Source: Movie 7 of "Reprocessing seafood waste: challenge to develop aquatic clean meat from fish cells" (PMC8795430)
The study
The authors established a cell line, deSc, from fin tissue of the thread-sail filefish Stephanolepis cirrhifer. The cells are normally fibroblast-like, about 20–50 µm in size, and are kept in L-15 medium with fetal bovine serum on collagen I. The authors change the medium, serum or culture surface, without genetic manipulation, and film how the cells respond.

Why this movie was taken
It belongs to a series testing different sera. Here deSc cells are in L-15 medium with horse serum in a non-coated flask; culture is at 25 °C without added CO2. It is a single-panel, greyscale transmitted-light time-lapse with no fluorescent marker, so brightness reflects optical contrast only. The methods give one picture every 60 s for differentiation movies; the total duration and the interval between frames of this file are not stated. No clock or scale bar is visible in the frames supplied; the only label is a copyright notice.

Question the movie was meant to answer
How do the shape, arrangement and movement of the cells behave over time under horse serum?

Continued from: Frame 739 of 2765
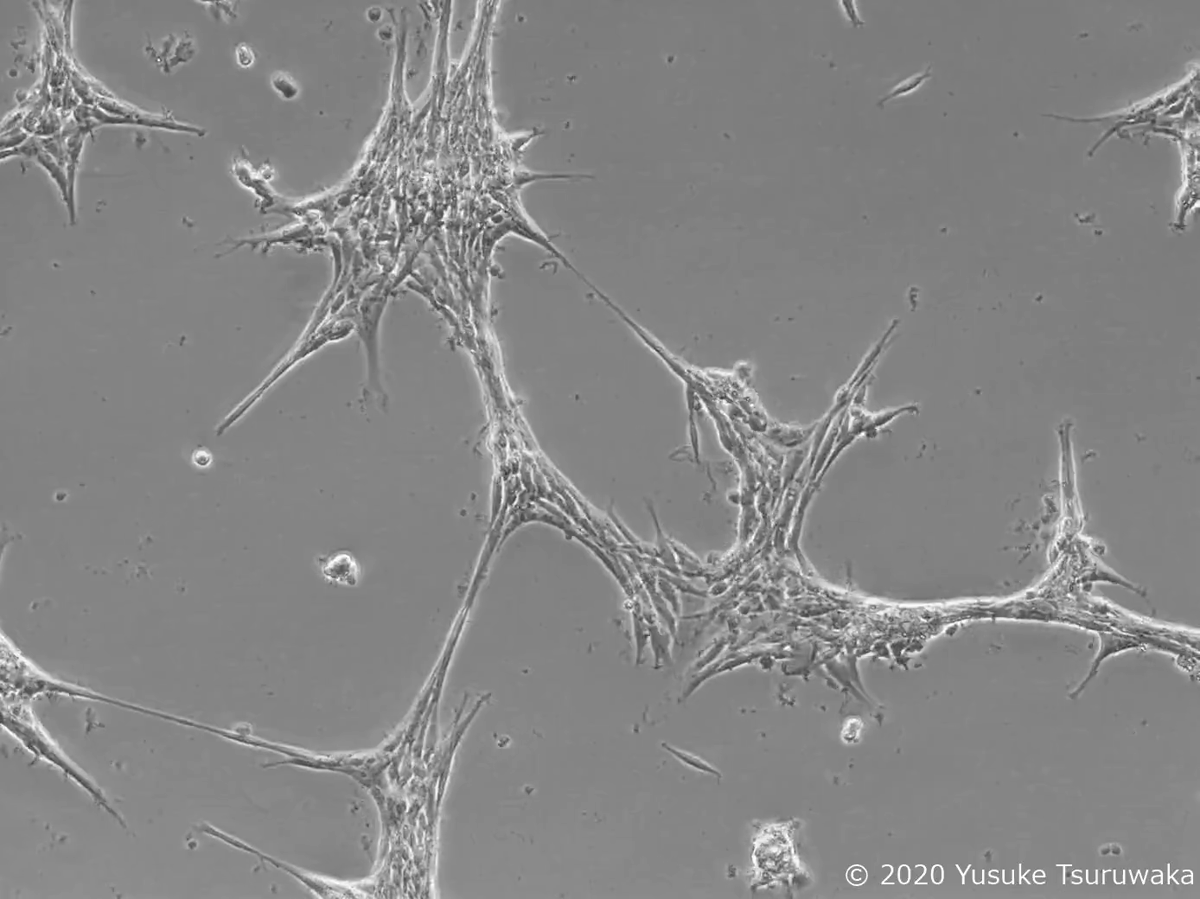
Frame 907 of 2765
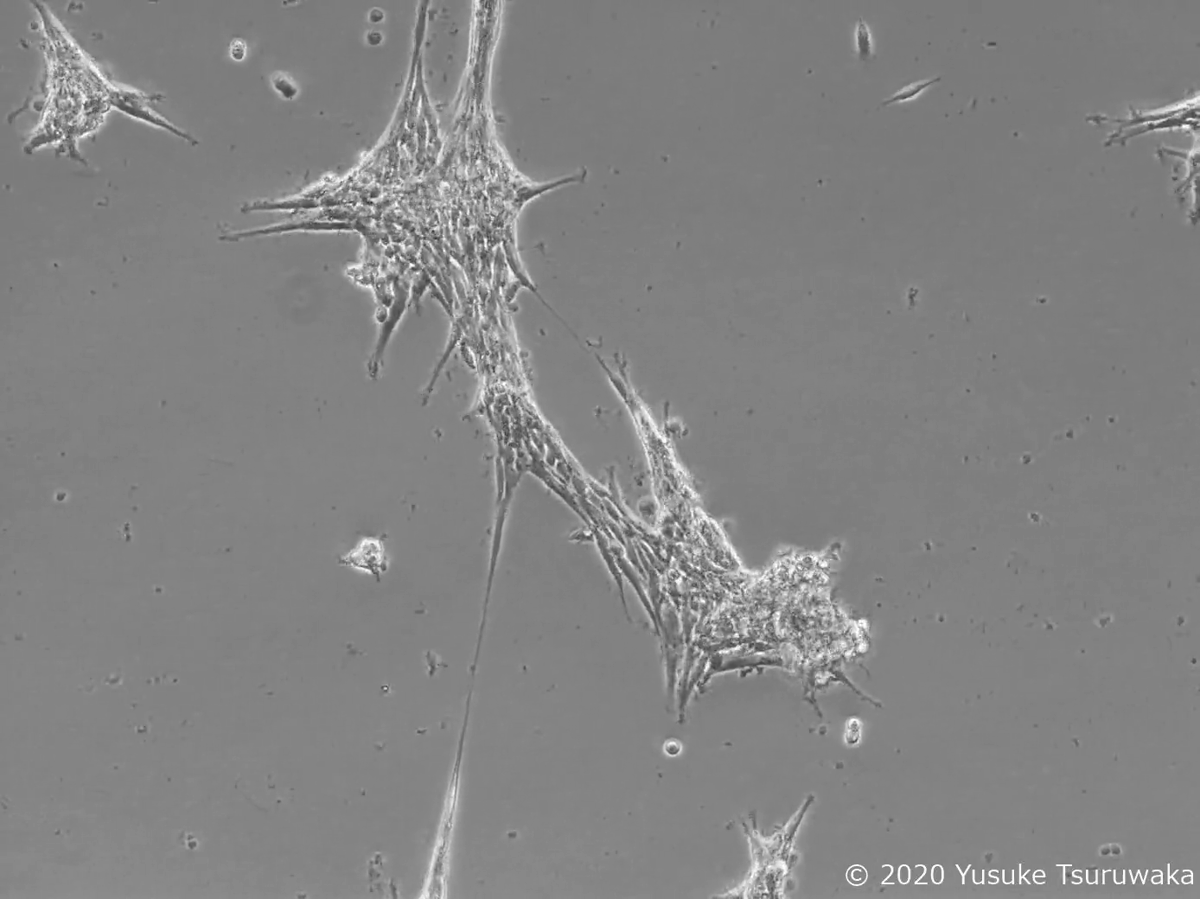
The deSc network is breaking at its outer anchors, so its own tension now gathers cells inward faster than they can spread. The lower-left link to the bottom strand gives way first. The right-hand cable then loses its far hold and recoils into a lumpy ball of rounded cells, briefly tethered by one stretched side arm. That arm lets go too, and the ball ends up against the central node, where it stays rounded. Actomyosin tension probably peels the weakest substrate adhesions while cell–cell contacts hold the mass together.

Slower pulling continues: the two arms above the central node merge into one strand, and the cables to the upper mass's side and to the bottom strand thin to threads, probably as cells withdraw toward both ends. The upper-left mass also compacts after losing anchors.

Spreading has not stopped, because the bright bottom clump sends out new processes. The lone spindle below the centre rounds early and stays single, so this rounding shows no division so far.

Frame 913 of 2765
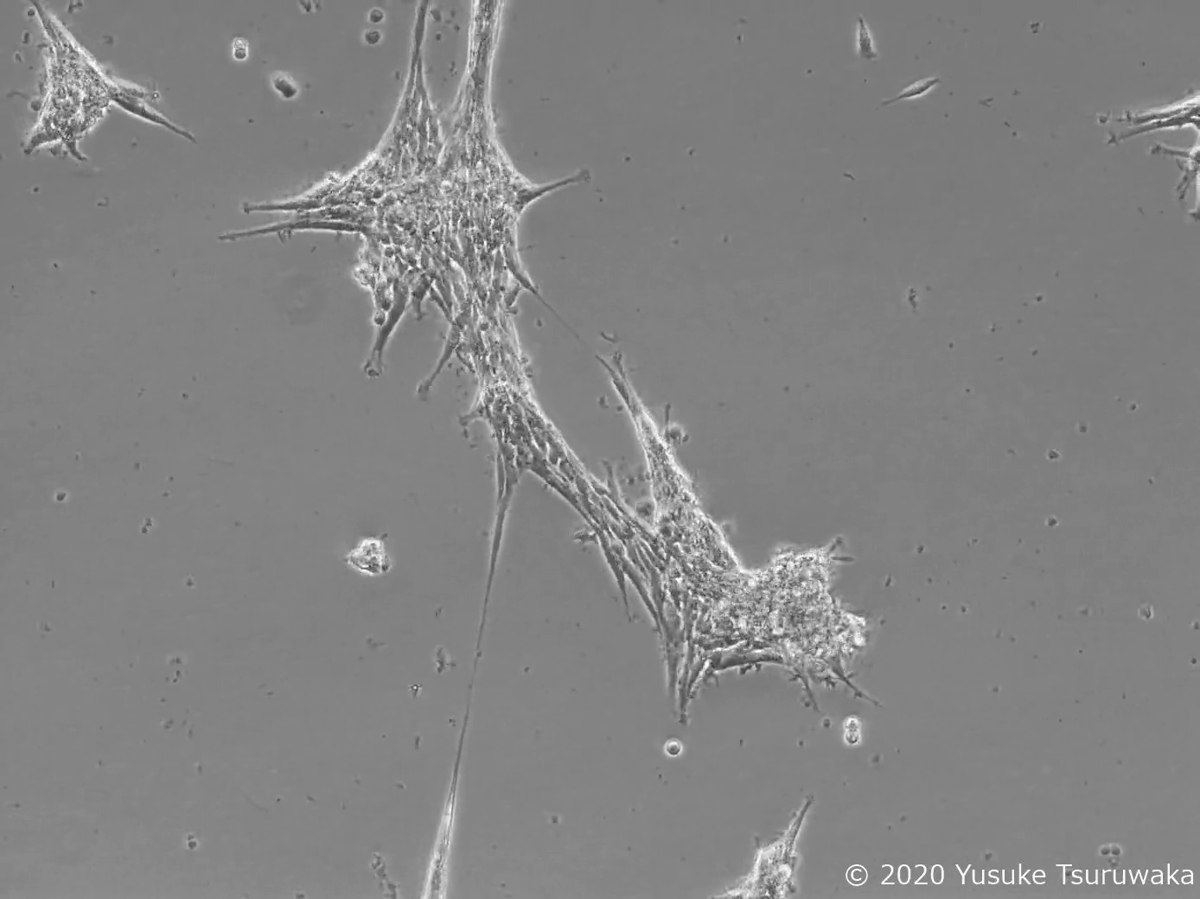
The deSc network is in a brief, near-static balance: over these few frames the remaining anchors carry the pull, and no major link breaks. The recoiled ball stays lumpy and rounded against the central node, with only its short edge processes shifting. Its cells have therefore not yet begun the respreading seen in the earlier ball, and this interval is too short to tell whether they will. The long thread to the bottom strand stays straight, and the fine one from the upper mass still seems to span its gap, as expected if both remain under tension.

The visible changes are at weakly held edges. The bottom clump draws in short processes on its left side while keeping its longer right-hand one, so some of its recent outgrowth was probably exploratory protrusion that failed to form lasting adhesions. The small isolated body left of the central node also pulls in its points slightly and becomes rounder.

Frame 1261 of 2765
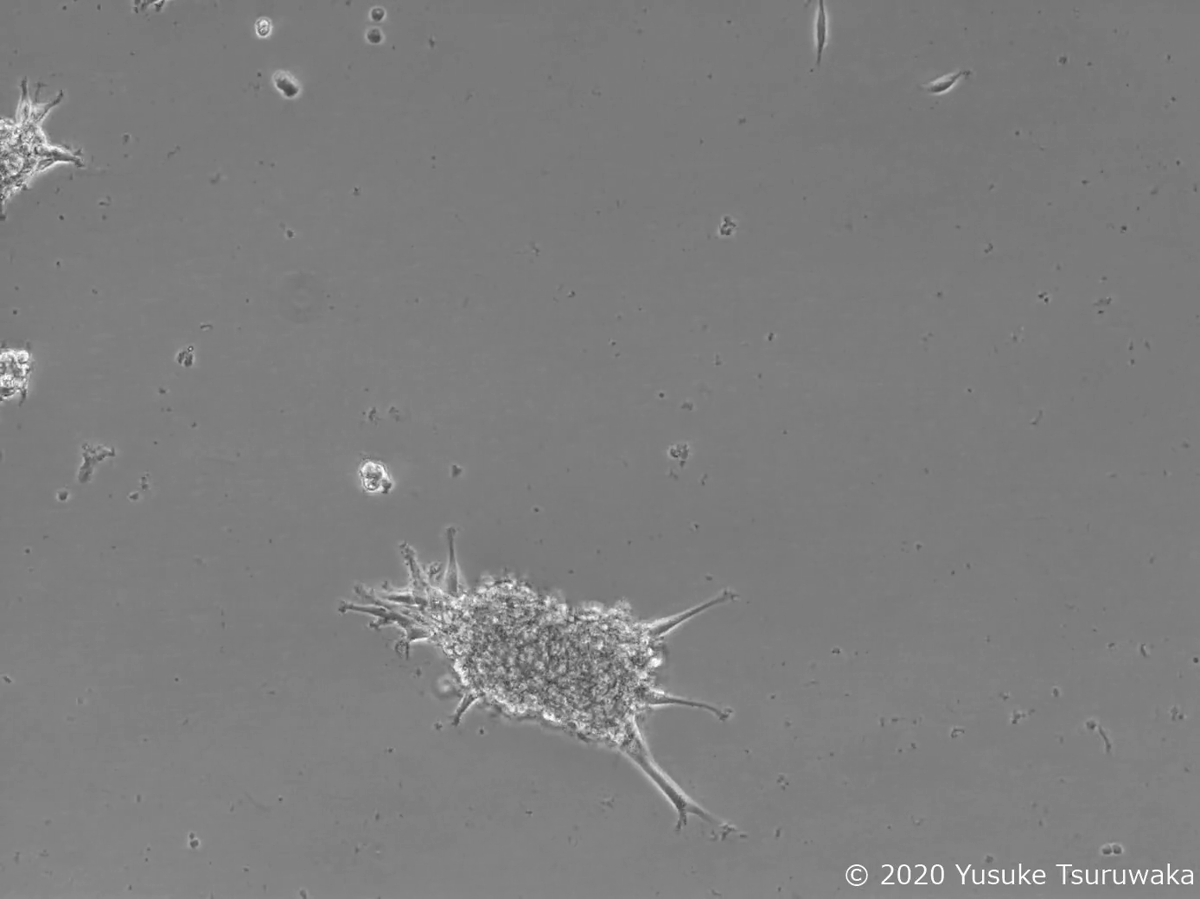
The deSc network has lost its long-range anchors, and cohesion has gathered it into one compact, multicellular aggregate. Early in the interval the upper mass releases from its attachments beyond the field and recoils toward the central node, becoming a rounded ball joined to it by two short strands. Stored actomyosin tension probably drove this fast collapse once the adhesions failed.

A slower phase follows. The gap between the strands closes, then the neck of the dumbbell fills in, as expected if contractility and cell–cell adhesion minimise exposed surface. The earlier recoiled ball is absorbed rather than respread, so balling up is less reversible without opposing anchors.

The aggregate sheds or withdraws most right-hand processes as it tilts, then sends out new ones with splayed tips that probably seek fresh grip. Its edge cells therefore remain motile, although its core stays thick and rounded. The upper-left mass also compacts, while separate lone cells persist as spindles, suggesting that collective tension, not just poor adhesion, drives the balling.

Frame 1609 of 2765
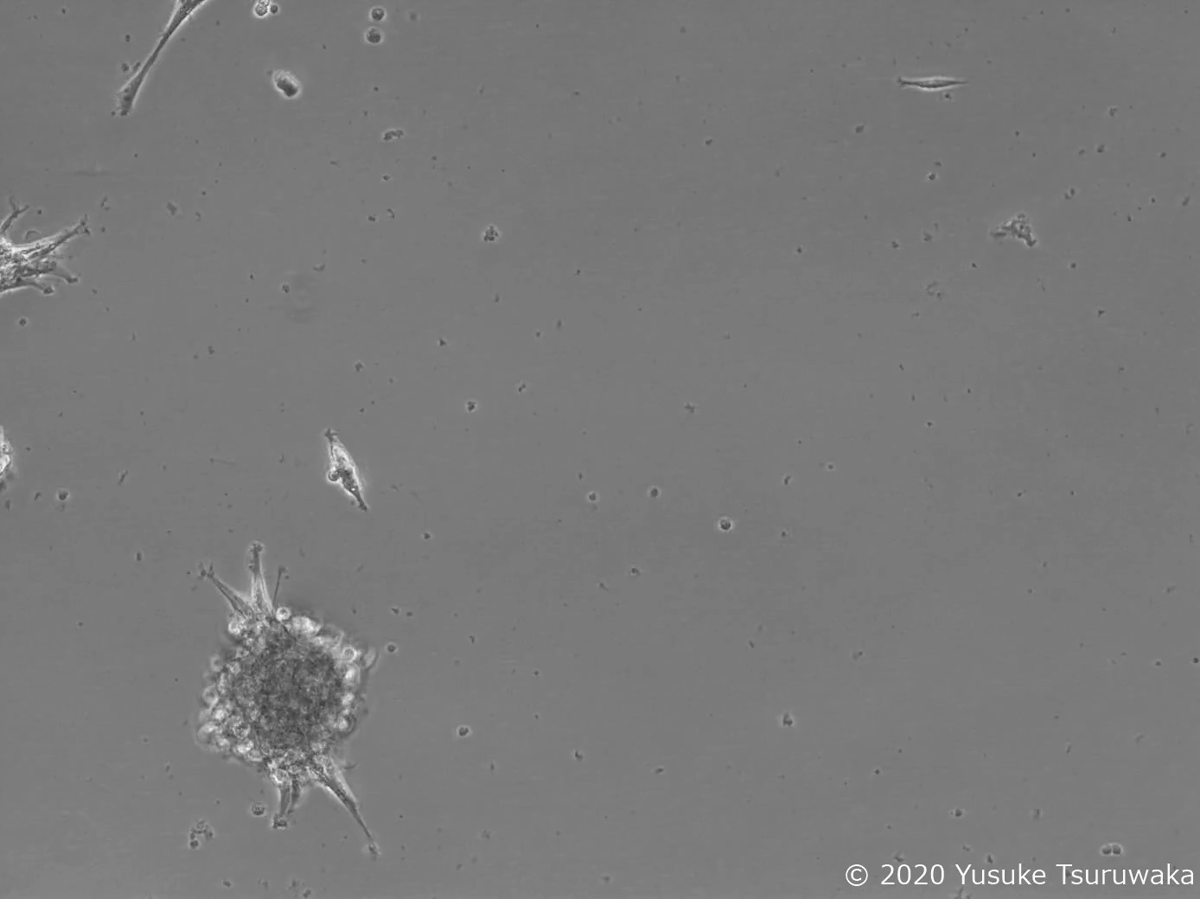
The deSc aggregate has rounded into a thick spheroid and now crawls as a unit. Its right-hand anchors release or retract first, and the elongated mass quickly shortens toward the side still holding processes, as expected when contractile tension loses its opposing grip. A slower phase follows: the outline shrinks only slightly, by about 5% in diameter, while the core turns from brighter to darker than the background, so the cells are probably packing into a taller mass rather than simply being lost.

The spheroid creeps toward the side where short processes work, while the opposite rim carries rounded, loosely packed cells, suggesting that uneven traction pulls it along. These rim cells may be poorly anchored, but blebbing or dying cells could look similar. One quick step interrupts the creep as a trailing process disappears, so release at the rear probably adds to pulling at the front. Later, processes lengthen into two groups at opposite ends, and movement slows, perhaps because their pulls now oppose each other.

The small isolated body above spreads into a spindle, briefly draws in, then re-extends, so it contains viable cells. A long strand advances in from the upper edge, and one lone spindle persists.

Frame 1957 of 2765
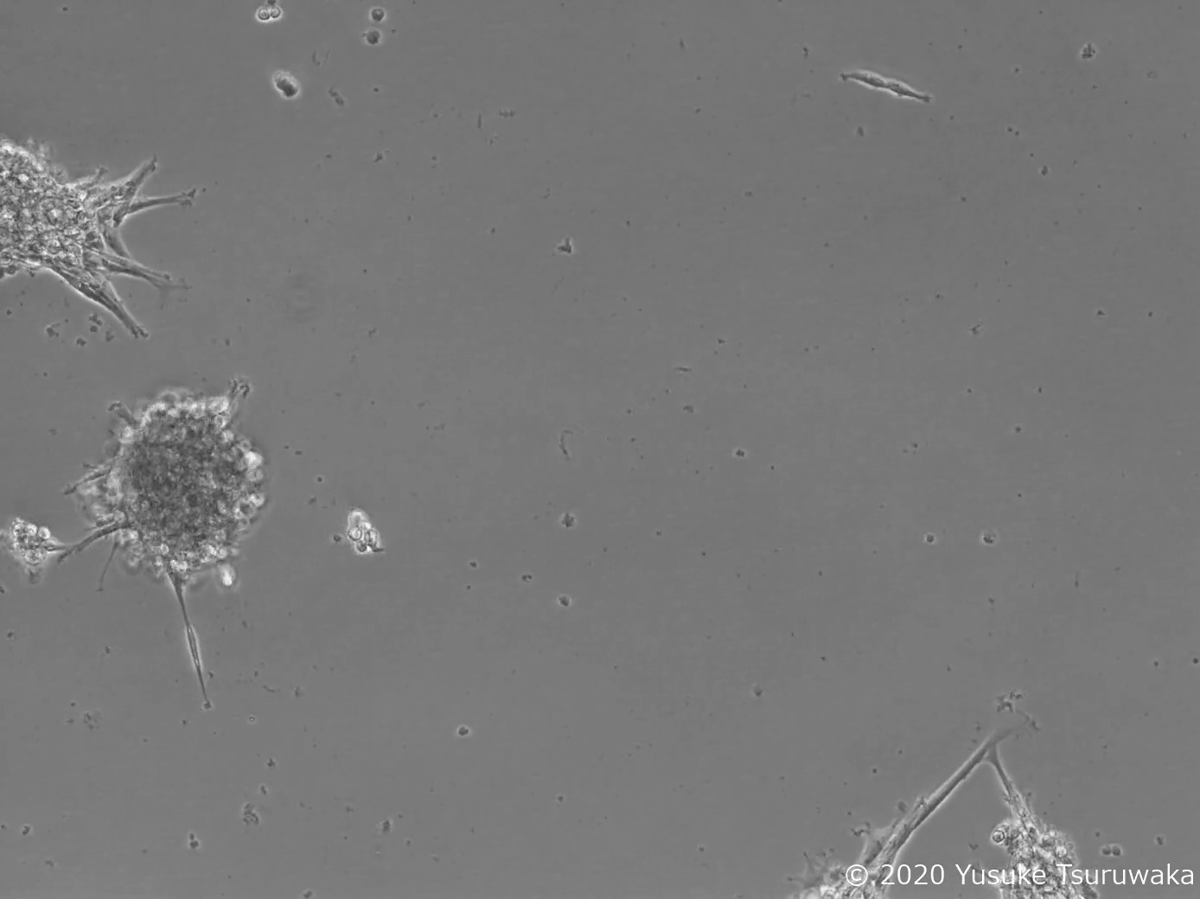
The deSc spheroid is migrating as a cohesive unit, with traction at its upper-left side winning over adhesion at the rear. Processes with splayed tips keep renewing on that side, while the lower ones gather into a tail that stretches as the body moves away, one of its cells drawn out on a long fine thread. Late on, this longest tail cell is gone and a bright round cell appears at the rim, probably the same cell after its substrate grip failed. The body jumps forward at that moment by about a seventh of its diameter, while a shorter tail process keeps its tip in place and stretches, supporting the idea that opposing pulls restrain it. The leading side then links to a small clump at the left margin. The core stays dense, so traction moves the spheroid without flattening it.

Aggregates elsewhere remain motile. The upper-left mass moves into view behind fanned spindles, and a mass from below extends two arms that meet as an arch, so network building continues. The small isolated cluster repeatedly contracts and re-extends, probably through cycles of adhesion and release. The lone spindle rounds for a long period and respreads; a second, rounded cell then enters from beyond the field, touches it and lines up end to end with it, so this pair forms by meeting rather than by division.

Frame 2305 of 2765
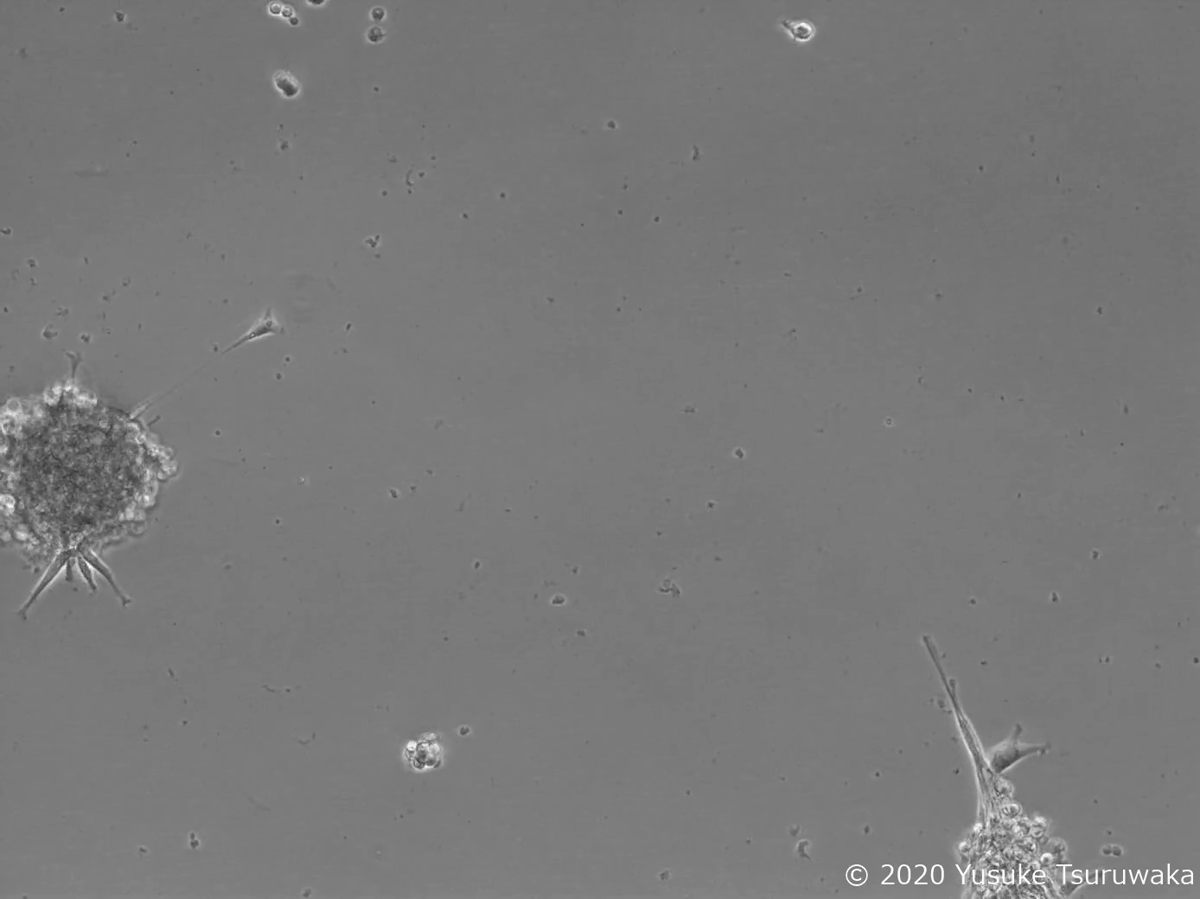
The deSc spheroid is held in a tug-of-war among its own leader cells, then moves quickly when one side lets go. Early on, its lower tail disappears and the small clump at the left margin is hauled in and absorbed. The upper-left mass comes close, then abruptly loses its outer processes and soon recoils out of view without joining. For a long phase the spheroid then barely moves, because spindles lengthen from opposite sides. Late on it shifts leftward: the lower-right leader loses its substrate grip and recoils into the rim as a bright round cell, the other right-hand processes follow, and one polarised cell stays behind on a fine thread, probably a leader whose substrate grip outlasted its cell–cell contact. Leaders can thus fail at either end. New processes fan from the lower edge.

The lower arch fails similarly. A spindle crawls outward from its apex, trailing a thread; later the left arm and this spindle are gone, and a round cell, then a flattened one, appears beside the remaining strand, possibly the recoiled spindle.

The small cluster crawls downward and rounds. The two cells that met end to end stretch into one thin spindle with no visible boundary, then shorten into a single oval with two dark internal regions, so they probably stay together; the movie cannot show whether they fuse.

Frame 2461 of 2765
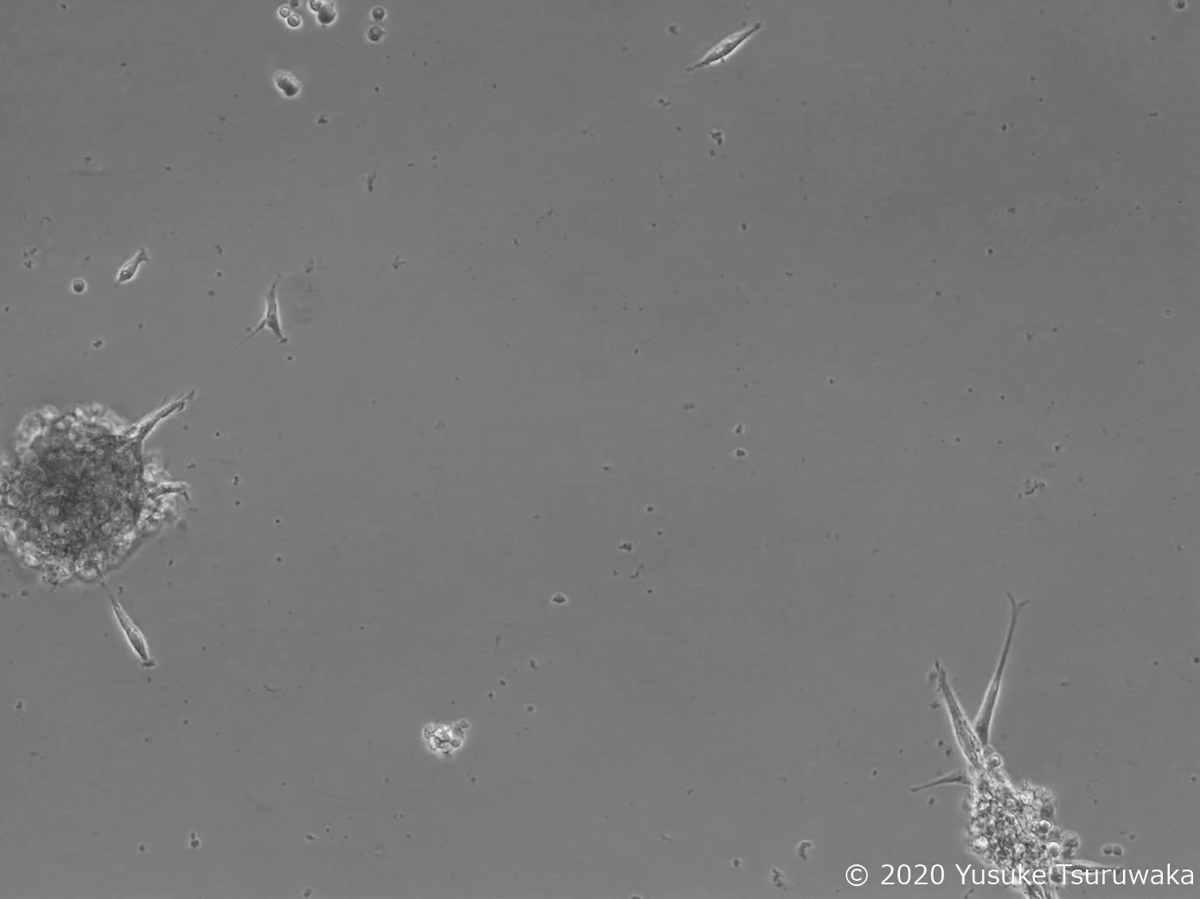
The deSc spheroid keeps trading leader cells for position: opposing pulls build slowly, then individual anchors fail. For most of the interval the body barely moves while spindles lengthen from its upper and lower sides. The upper ones then disappear abruptly and the body shifts downward. A rounded cell appears near their former tips and soon becomes a short spindle, probably a leader torn from the aggregate that kept its grip on the plastic. The lower-left processes vanish next, and the lower-right leader is left joined by a narrow tail. Repeated losses like this suggest that leaders' cell–cell contacts can yield before their substrate adhesions.

The lower-right aggregate is instead advancing up into view. The flattened cell beside its strand spreads broadly, then narrows into a long spindle, so two leaders probably haul the mass forward together.

The rounded body formed by the two joined cells respreads as one spindle, so rounding has not ended its ability to polarise. The small cluster stays compact.

